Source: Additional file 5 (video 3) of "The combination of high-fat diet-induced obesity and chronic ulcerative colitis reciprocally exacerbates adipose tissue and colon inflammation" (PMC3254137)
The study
The authors ask how diet-induced obesity and chronic ulcerative colitis relate to each other in male C57BL/6 mice. Four groups are compared over 8 weeks: control, colitis (two 5-day cycles of 3% dextran sodium sulfate in the drinking water), high-fat diet (HFD), and colitis + HFD.

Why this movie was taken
It is the example for the HFD group (61% of energy as fat, plain drinking water, no colitis induction). It is intravital microscopy of the microvasculature of epididymal (visceral) adipose tissue in an anaesthetised mouse. Rhodamine 6G, injected into the jugular vein, is the fluorescent dye used to make leukocytes and their interactions with the vessel wall visible; it appears bright on grey. Single panel, x20 objective, video camera. No clock or scale bar is seen in the supplied frames, and the frame interval is not stated. The authors scored leukocytes as rolling (slower than the regular flow) or adherent (stationary for at least 30 s).

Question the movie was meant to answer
How do leukocytes behave in adipose tissue microvessels of a mouse fed a high-fat diet without colitis?

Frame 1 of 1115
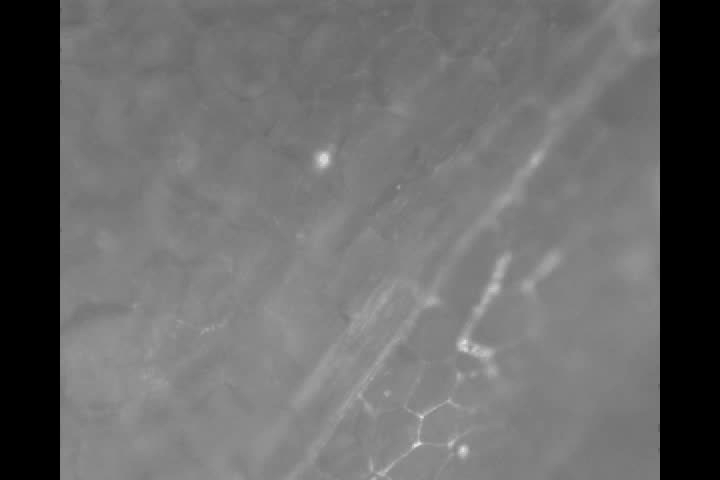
Epididymal fat is a packing of large adipocytes, each filled by one lipid droplet that squeezes its cytoplasm into a thin rim, with capillaries threading between the cells and draining into venules. Polygonal outlines beside the main vessel show this packing. Rhodamine 6G collects in the energized mitochondria of living cells, so it marks leukocytes and platelets strongly and also stains endothelium and other tissue cells; red cells, lacking mitochondria, stay dark.

In other inflamed vascular beds, activated venular endothelium displays selectins, which slow passing leukocytes into rolling, then ICAM-1 and VCAM-1, which hold them through integrins. The experiment asks whether eight weeks of high-fat feeding alone pushes visceral fat endothelium into that state.

At the start, a long vessel crosses the tissue between pale, roughly parallel walls, probably a venule, though flow direction is needed to confirm that. No dense row of leukocytes lines it. Two compact, bright, rounded bodies, one on each side of it, are likely leukocytes, in small vessels or in the tissue. The short, angled, granular segments between adipocytes are probably capillaries holding labelled cells or platelets, or with strongly stained walls. A single frame cannot separate rolling, adherent and resident cells.

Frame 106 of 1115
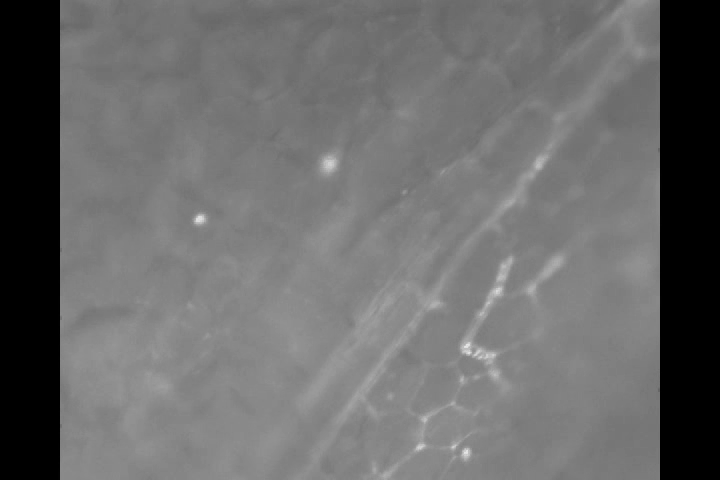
A leukocyte is travelling slowly through the fat, probably along a small vessel that lacks enough contrast to be seen. It starts as a faint blur, sharpens as it enters the focal plane, and covers about one of its own diameters every eight frames at a fairly even pace, its path bending as it nears the leukocyte on that side of the main vessel. That second cell keeps its place in the tissue, so the approach is real movement rather than tissue drift.

Beside the stationary cell, much smaller bodies, probably platelets, file along a narrow unseen channel roughly parallel to the main vessel and away from that cell. In muscle venules, rhodamine-labelled platelets have been used to infer blood flow (PMC4010495). Here the best-followed one moves at about the same rate as the leukocyte, in a different direction. Slow flow in narrow vessels is therefore as good an explanation for the leukocyte's pace as rolling, in which selectin bonds form at the front and break at the rear; the flow in its own vessel is not seen.

The two original bright cells stay put, but this interval is too short to score them as adherent. The angled segments keep a fixed granular pattern, which favours stained wall cells or lodged cells over flowing ones. No leukocytes line the main vessel.

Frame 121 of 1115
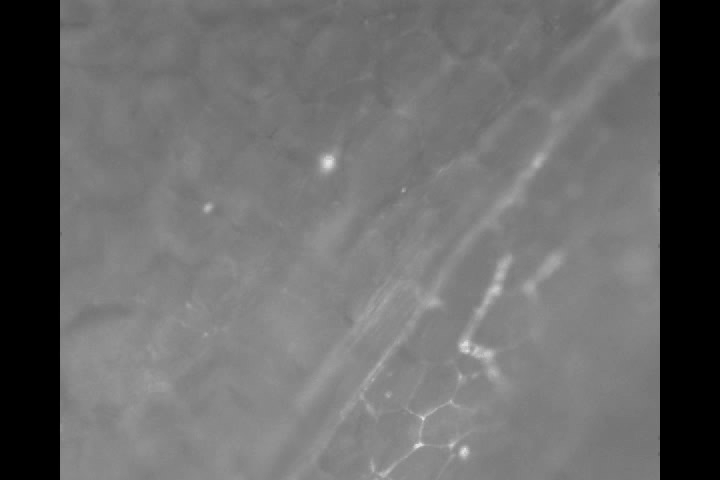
The leukocyte keeps creeping through the fat, covering about one cell diameter in this short interval while the leukocyte nearest it holds its place in the tissue. Its steady, slow advance without a visible stop fits continued rolling, in which new bonds to the endothelium form as old ones break. Slow flow in an unseen capillary remains possible. Its dimming and smaller outline come with a focus shift, so they do not show detachment or a change of shape.

As the focus passes through the angled segments, they join fine branches running along adipocyte borders, which strengthens their reading as capillaries. Their speckles stay fixed and are far smaller than leukocytes, so they are probably mitochondria-rich wall cells or trapped platelets, rather than lodged leukocytes.

Speckles along the main vessel wall are likewise too small to count as leukocytes. Arched, adipocyte-like outlines lie between its pale borders, so fat cells may overlie it, and its identity as a venule remains unproven.

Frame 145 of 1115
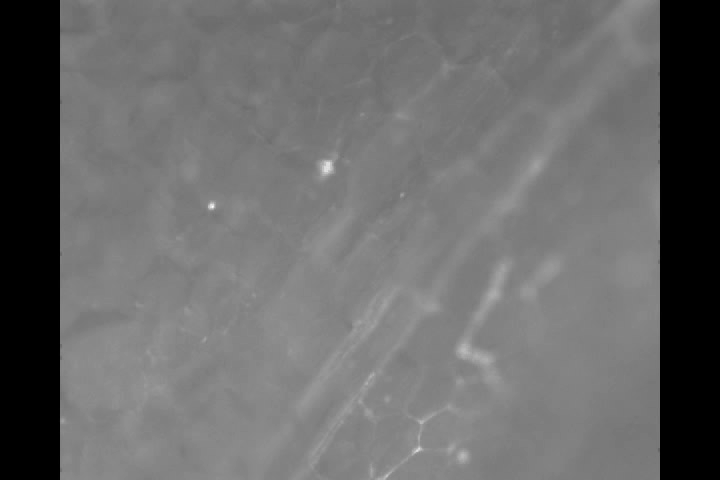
The travelling leukocyte is still creeping through the fat, but at about half its previous pace. It gains about one cell diameter on the tissue over a longer interval than the last, slowing gently without a stop. Beyond the small tissue shift shared by the stationary leukocytes, its path is still roughly toward its neighbour. Smooth slowing fits a cell entering a narrower lumen or a capillary branch whose flow is falling; a rolling cell forming more or longer-lived bonds to the endothelium would also slow, so the movement alone does not choose between them. It has not arrested.

The neighbouring leukocyte stays fixed at the end of a faint thin line running between adipocytes, probably a capillary, so it may be lodged or adherent there. The interval is still too short to score it.

The granular capillary segments lose their crossbands only because focus moves away. Fine lengthwise strands along the main vessel's border are probably perivascular fibres or elongated wall cells; no leukocytes have gathered there.

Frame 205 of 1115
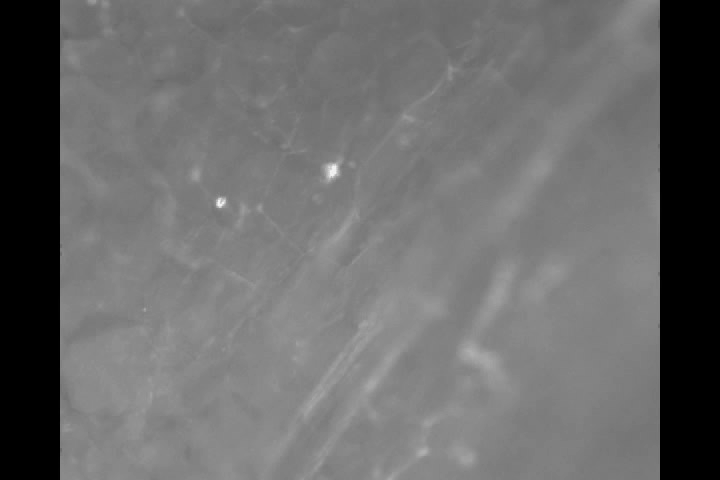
The travelling leukocyte comes to a halt. It creeps about one more cell diameter, ever more slowly, until roughly frame 183, then keeps a nearly constant position relative to the stationary leukocyte beside it while both shift with the tissue. Meanwhile small bodies, probably platelets, keep passing along the narrow channel beside the stationary cell, covering several of their own diameters as the leukocyte stops. Flow therefore persists in a neighbouring microvessel, and the halt is local rather than a general stop of the circulation. A rolling cell would stop like this if activated integrins bound endothelial ICAM-1 or VCAM-1 firmly, but a cell wedged in a narrow capillary, or in one branch whose flow has fallen, would look the same. The pause is too brief to count as adhesion.

As the focal plane shifts, thin branches come into view between the adipocytes around this cell, probably capillaries. Their closeness supports a microvessel path, though its lumen is still unresolved, so mechanical slowing is a strong rival to rolling. The neighbouring leukocyte remains in place, and no leukocytes collect along the main vessel.

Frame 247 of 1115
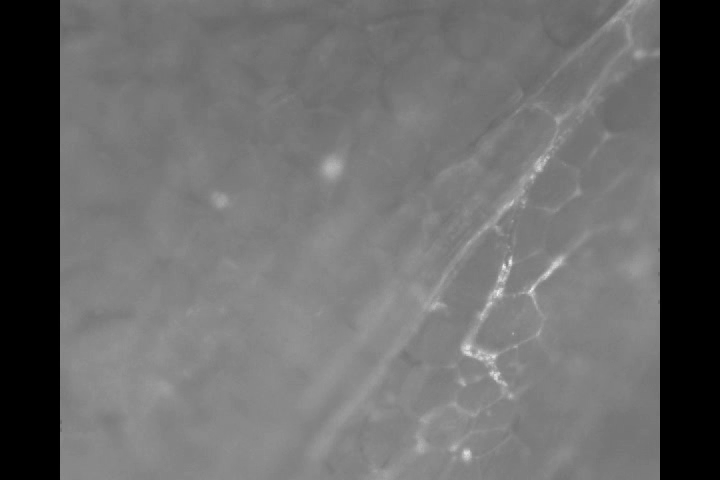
The travelling leukocyte now appears to have stopped: it keeps the same spacing from its stationary neighbour throughout, and both fade only because focus shifts away from them. This strengthens arrest over a momentary pause between steps, but firm integrin binding, lodging in a narrow capillary and lost flow remain indistinguishable, and the hold cannot yet be scored against the 30-second criterion.

Across the main vessel, thin stained seams enclose polygonal adipocytes, probably their cytoplasmic rims together with capillaries in the grooves between them. The angled granular segments now connect through a narrow link to a similar granular strip on the vessel border, which supports a branching microvessel. Their grains hold their pattern instead of streaming, so they probably belong to mitochondria-rich endothelial or perivascular cells; trapped platelets or resident macrophages remain possible.

The rounded cell on this side also stays put near adipocyte borders, but could be intravascular or resident. No leukocytes are seen rolling or clustering along the vessel here.

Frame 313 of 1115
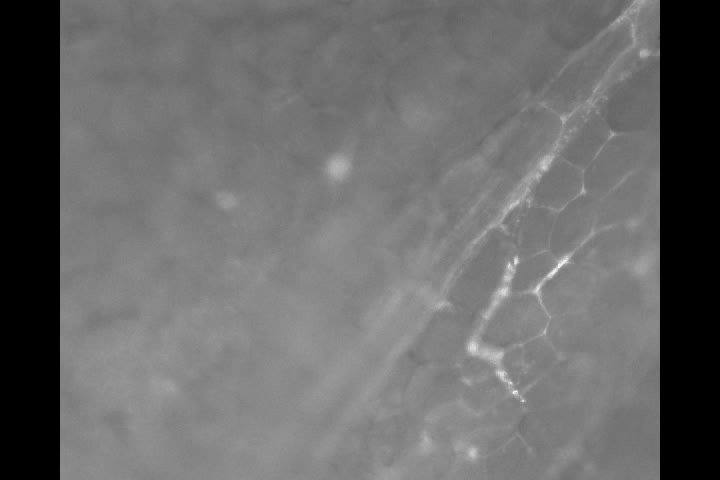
The arrested leukocyte still holds its place: its spacing from its neighbour is unchanged, and both move only with the small shift shared by the capillary network. Neither creeps, even in short steps, so a pause between rolling steps becomes less likely. Bonding and mechanical lodging remain unresolved. If this is ordinary video rate, the hold has lasted only several seconds, well short of the 30-second criterion.

On the other side of the main vessel, adipocytes now show as a more continuous sheet of polygons, because the focal plane has moved. Their stained seams meet in three-way junctions, as expected of tightly pressed fat cells, and a brighter strand running into these seams is probably a capillary. The granular segments blur without their pattern travelling, so stained wall cells remain likelier than flowing cells. No leukocyte visibly rolls or newly attaches along the vessel border, so there is little sign of widespread recruitment here.

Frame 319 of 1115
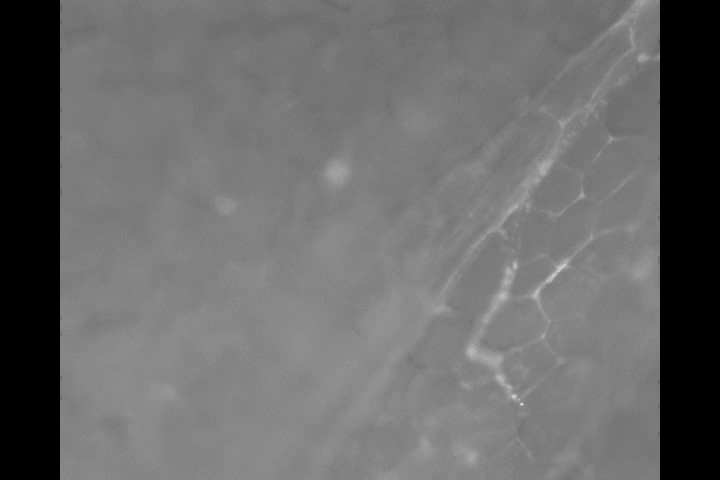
The fat's microcirculation shows no new leukocyte behaviour over these few frames. The arrested leukocyte keeps its spacing from its neighbour, and both move by the same small amount and in the same direction as the capillaries and adipocyte borders. That is the tissue moving, perhaps with breathing or gut motion, and not cells resuming their roll. The hold is slightly longer but still far too short to score as adhesion, and it cannot separate integrin binding from lodging in a narrow capillary.

The granular capillary segments ride with the tissue and keep their grain order, which again favours stained wall cells, although trapped platelets would also stay fixed. Leukocytes, capillaries and adipocyte seams all dim together, so this is an imaging or focus change and does not show dye loss or mitochondrial depolarization in particular cells. No leukocyte newly rolls or attaches along the main vessel.

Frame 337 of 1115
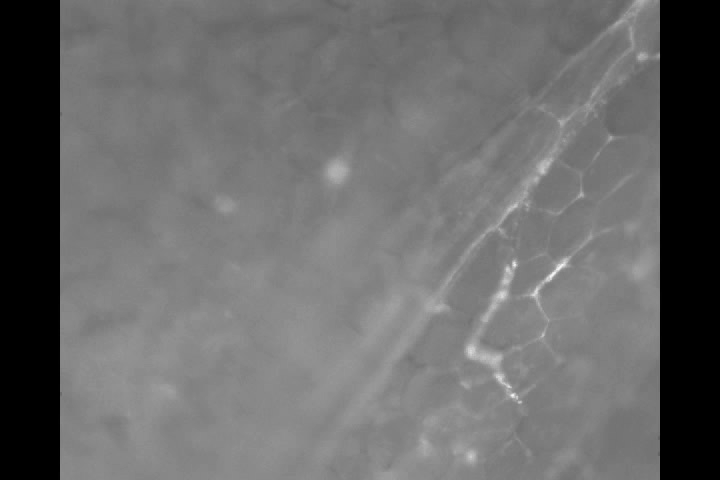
The fat's leukocytes stay where they were. The arrested leukocyte and its neighbour keep the same spacing, and both move only by the slight shift shared with the adipocyte borders. This extends the hold a little, but it is still too short to score as adhesion on this record, and integrin binding still can't be told from lodging in a narrow capillary.

Deeper along the main vessel, two pale bands flank a darker strip more clearly as the focus changes. The strip could be a lumen darkened by unlabelled red cells between stained walls, or the gap between paired vessels, such as an arteriole and venule. No blood cells are seen streaming through it, so neither its flow nor its type is settled.

The angled capillary segments look more sharply grained, yet their main grains keep their order and don't travel, which again fits stained wall cells or trapped platelets. No new leukocyte rolls or attaches along the vessel, so widespread recruitment is still not evident here.

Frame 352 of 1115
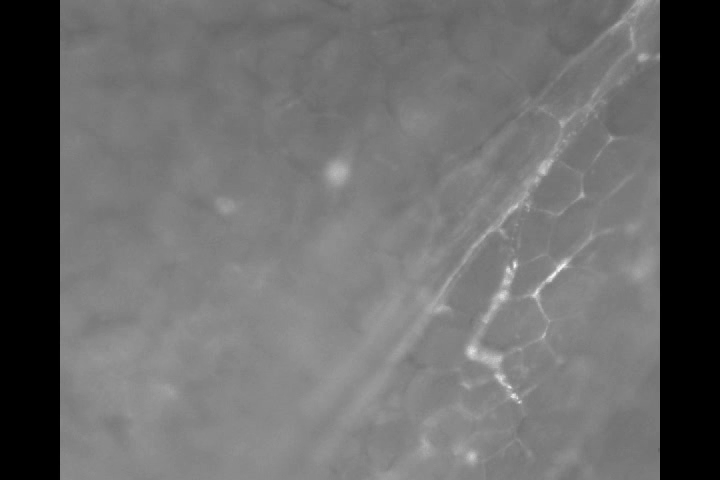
The leukocytes hold their positions for another brief interval. The arrested cell and its neighbour keep the same spacing and move only with the slight shift shared by the adipocyte borders, so rolling has not resumed. This adds little to the hold and still does not meet the adhesion criterion or separate integrin binding from lodging in a narrow capillary.

The tissue around the main vessel shows more of its structure as focus changes. Fine lengthwise strands sharpen between its borders and keep their course, as expected of perivascular fibres or elongated wall cells rather than streaming blood. A small stained spur on the vessel border stays in place and tapers against the neighbouring adipocyte; it is probably a wall or perivascular cell, or the stump of a side branch, and not a newly attached leukocyte.

The granular capillary segments keep their grain order, and no leukocyte visibly joins the vessel wall, so local recruitment remains sparse.

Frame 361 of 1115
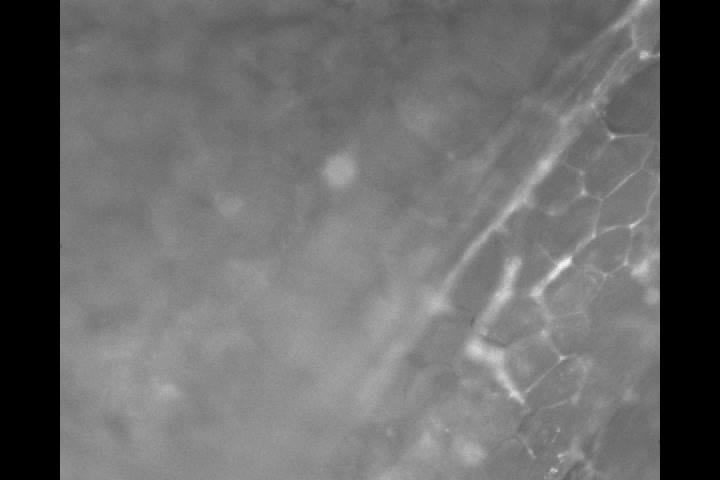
The leukocytes have still not moved relative to the fat. The arrested cell and its neighbour keep the same spacing and drift together by only a small amount, so the hold lengthens slightly without reaching the 30-second criterion. The larger, paler look of both cells is defocus and does not indicate spreading on endothelium.

On the other side of the main vessel, the focal plane now catches more of the adipocyte sheet, whose stained seams close into polygons meeting at three-way junctions. One granular segment runs without a break into these seams, as expected of a capillary lying in the groove between fat cells. Fine threads across one adipocyte's face are probably its thin cytoplasm or overlying matrix. A few new bright grains deeper in the sheet are too small for leukocytes and appear with the focus change, so they are not evidence of arrival.

The spur on the vessel border swells to a rounded glow in its old place, again from defocus and not attachment.

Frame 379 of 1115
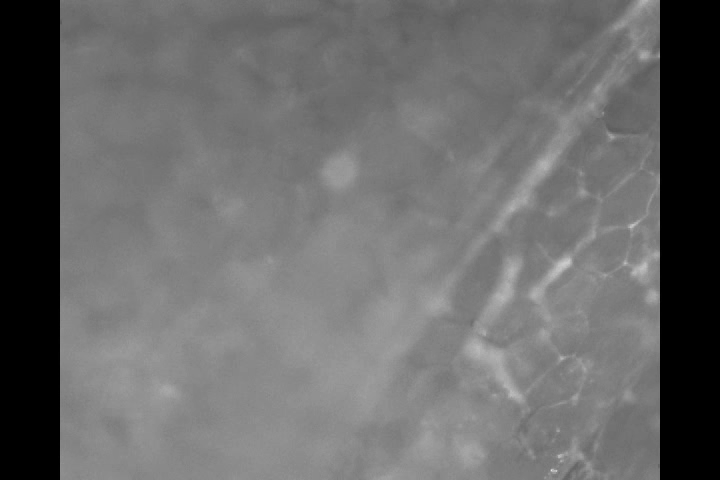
The fat's leukocytes again hold their positions: the arrested cell and its neighbour keep their spacing while both fade and broaden with defocus, so there is no sign of renewed rolling. The arrested cell is now so faint that small creeping steps would be hard to detect, and this interval adds only weak support to the hold.

Beside the main vessel, individual adipocytes stand out more clearly as the vessel border blurs. One fat cell fills the space between that border and the angled capillary segments, and another lies along the course of the border where it fades. The vessel and these cells therefore probably sit at different depths, which fits the earlier suggestion that fat cells partly overlie it.

The capillary segments lose their fine grain but keep their outline and branching. A small speck sharpening where two segments meet is far smaller than a leukocyte and is probably part of the wall or a platelet, not a newly arrived leukocyte.

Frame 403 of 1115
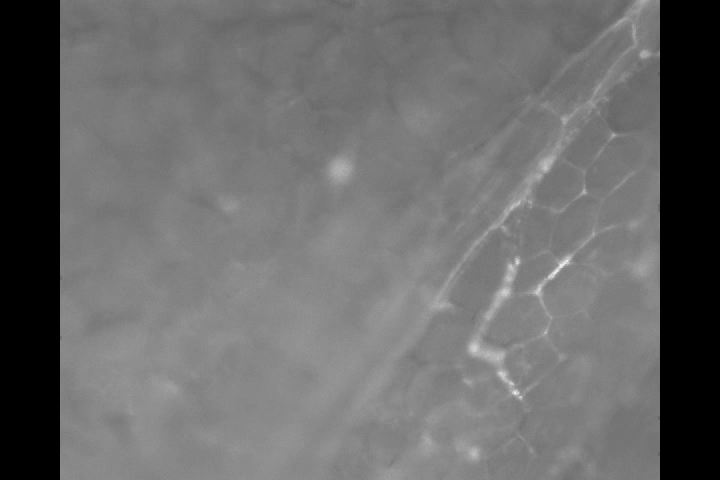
The fat's leukocytes still hold: as focus returns, the arrested cell and its neighbour sharpen with essentially the same spacing, so no creeping is evident. A faint streak again runs from the neighbour, supporting its position in or beside a capillary.

The clearest new information concerns the main vessel. Between its pale borders, toward their upper end, thin seams now close around elongated adipocytes and meet the borders at three-way junctions. At this depth, part of what looked like vessel wall is therefore probably adipocyte edge and the capillaries following it; a larger vessel could still lie underneath. The absence of leukocytes along these borders is thus weaker evidence about venular recruitment than earlier notes implied.

The granular segments narrow into beaded strands joining adipocyte seams, as expected of capillaries in the grooves. Their beads resolve in place without streaming. The spur sharpens at the corner between two fat cells, favouring a fixed junctional or perivascular structure over an attached leukocyte.

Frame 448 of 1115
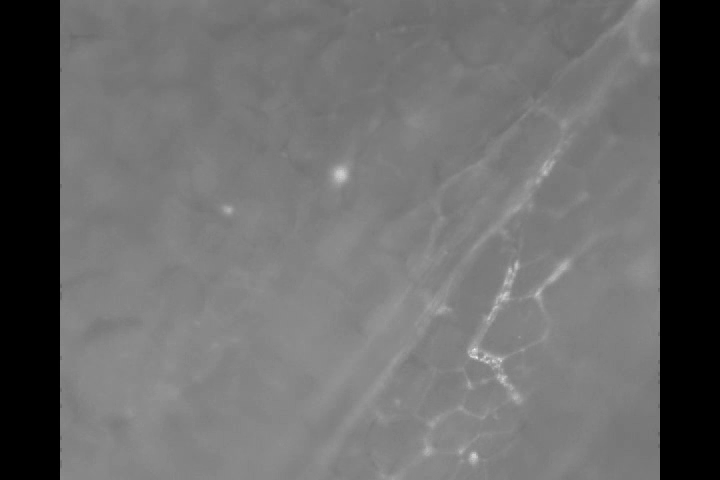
The fat's leukocytes remain held. The arrested cell and its neighbour sharpen into compact bodies with unchanged spacing, and both shift only as far as the capillaries do. Seeing both crisply makes this a firmer test than the last two intervals, so renewed creeping is unlikely, though binding and lodging still look alike. The arrested cell appears clearly smaller than its neighbour; it may be a smaller leukocyte, or a platelet clump that was taken for one.

The short elbow of the granular capillary now resolves into fine grains, apparently along both edges with a darker middle. That would fit mitochondria-rich wall cells around a lumen better than packed blood cells, and no grain travels along it.

Deeper focus brings out another group of adipocytes, and the rounded cell on that side sits at their seams. It could be held in a groove capillary or be a resident macrophage. No new leukocyte arrives.

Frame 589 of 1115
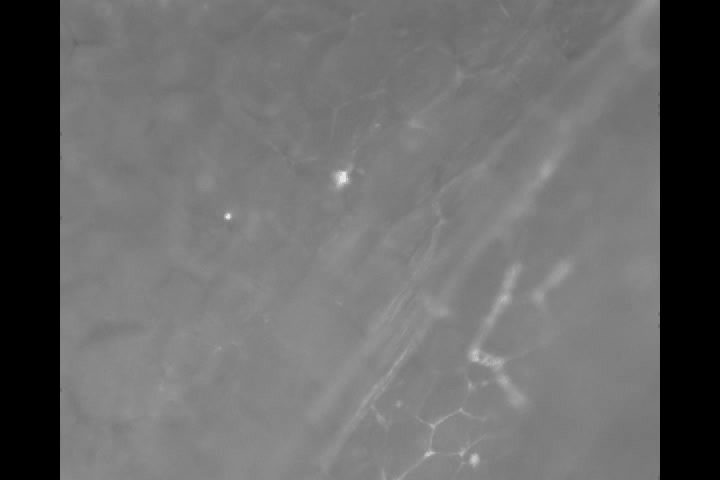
The arrested leukocyte has begun to creep again, very slowly. In sharp focus it backs away from its neighbour by about half its own diameter, roughly retracing the way it came, while the adipocyte texture immediately around it, the neighbour and the capillary elbow keep their places. Uneven movement of fat layers is therefore an unlikely cause. A weakly attached cell slipping in its vessel, a small reversal of flow in that branch, or slow crawling on the endothelium could do this. It has not resumed its earlier pace, which was some forty times faster. At ordinary video rate it has been near this spot for roughly 14 to 16 seconds, still short of adhesion.

The neighbour is now clearly the larger cell and sits where a beaded strand meets fine branches between adipocytes, which strengthens its placement in or beside a capillary. It could be a lodged leukocyte, a small cluster or a perivascular macrophage.

Wavy lengthwise strands sharpen along both sides of the main vessel's lower part, as expected of perivascular fibres or elongated wall cells. This supports a real vessel there, even if adipocytes form part of the apparent border higher up. No leukocytes collect along it.

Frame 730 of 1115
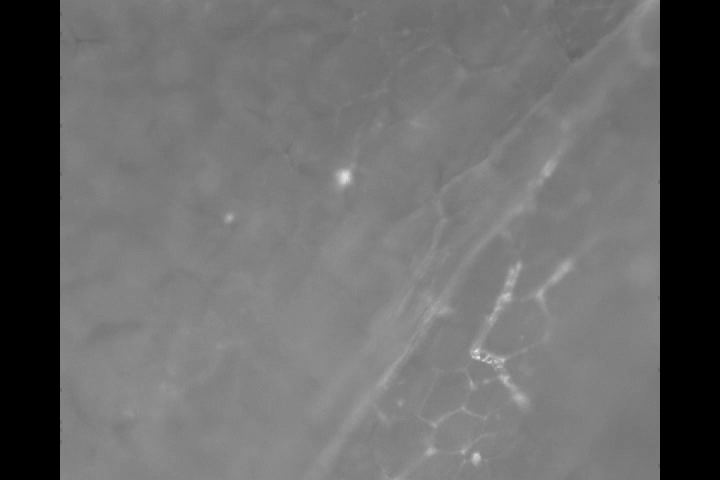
A leukocyte-sized bright body appears in the main vessel's lower part near frame 647 and a similar one lies farther down the vessel in the next image, then it is gone. It is probably one leukocyte carried past, several times faster than the creeping cell seen at the start, though two sightings cannot exclude two cells. It does not stay to roll or adhere. Small bodies, probably platelets, also still pass along the narrow channel beside the large stationary cell, so that microvessel remains perfused.

The arrested leukocyte goes on slipping away from its larger neighbour, by about a third of its diameter over this interval, while the fat around it hardly shifts. Slow crawling or slippage remains more likely than tissue movement. At ordinary video rate it has been near its stopping place for about 18 to 22 seconds.

The granular microvessel now sharpens into short bands across its long arm and grains along both edges of its elbow, all fixed in order. Transverse bands could be mitochondria-rich mural cells, pericytes or smooth muscle, wrapped around the vessel, so it may be a small arteriole rather than a capillary; lodged platelets are less likely. Fine links from its arms nearly encircle one adipocyte.

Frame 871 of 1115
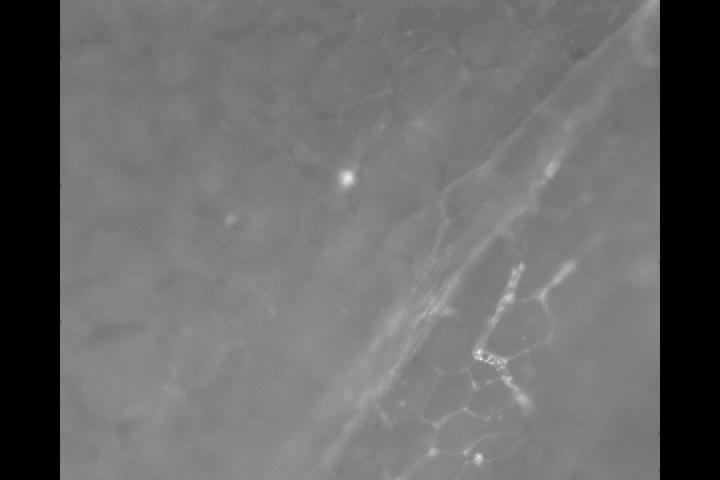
The main vessel shows its first sustained hints of moving blood. Lengthwise bright streaks between its borders redraw from one image to the next, while the banded microvessel beside it keeps every grain in order and in similar focus. Some of these streaks are therefore probably labelled platelets or leukocytes drawn out along the flow, mixed with fixed strands such as elongated endothelium or perivascular fibres. The cells cannot be followed between images, so neither direction nor speed is settled. A brighter patch on the lower border lasts only about ten frames, too short to count as an attached leukocyte, and no leukocyte rolls visibly along the wall.

In the narrow channel beside the large stationary cell, another small body, probably a platelet, moves along the same route as earlier ones, starting slowly and then keeping a similar pace.

The arrested leukocyte keeps slipping from its larger neighbour by about a quarter of its diameter. At ordinary video rate it has been near its stopping place for about 23 to 28 seconds, but it is not strictly stationary, and weak adhesion, slow crawling and slippage in a narrow lumen all remain possible.

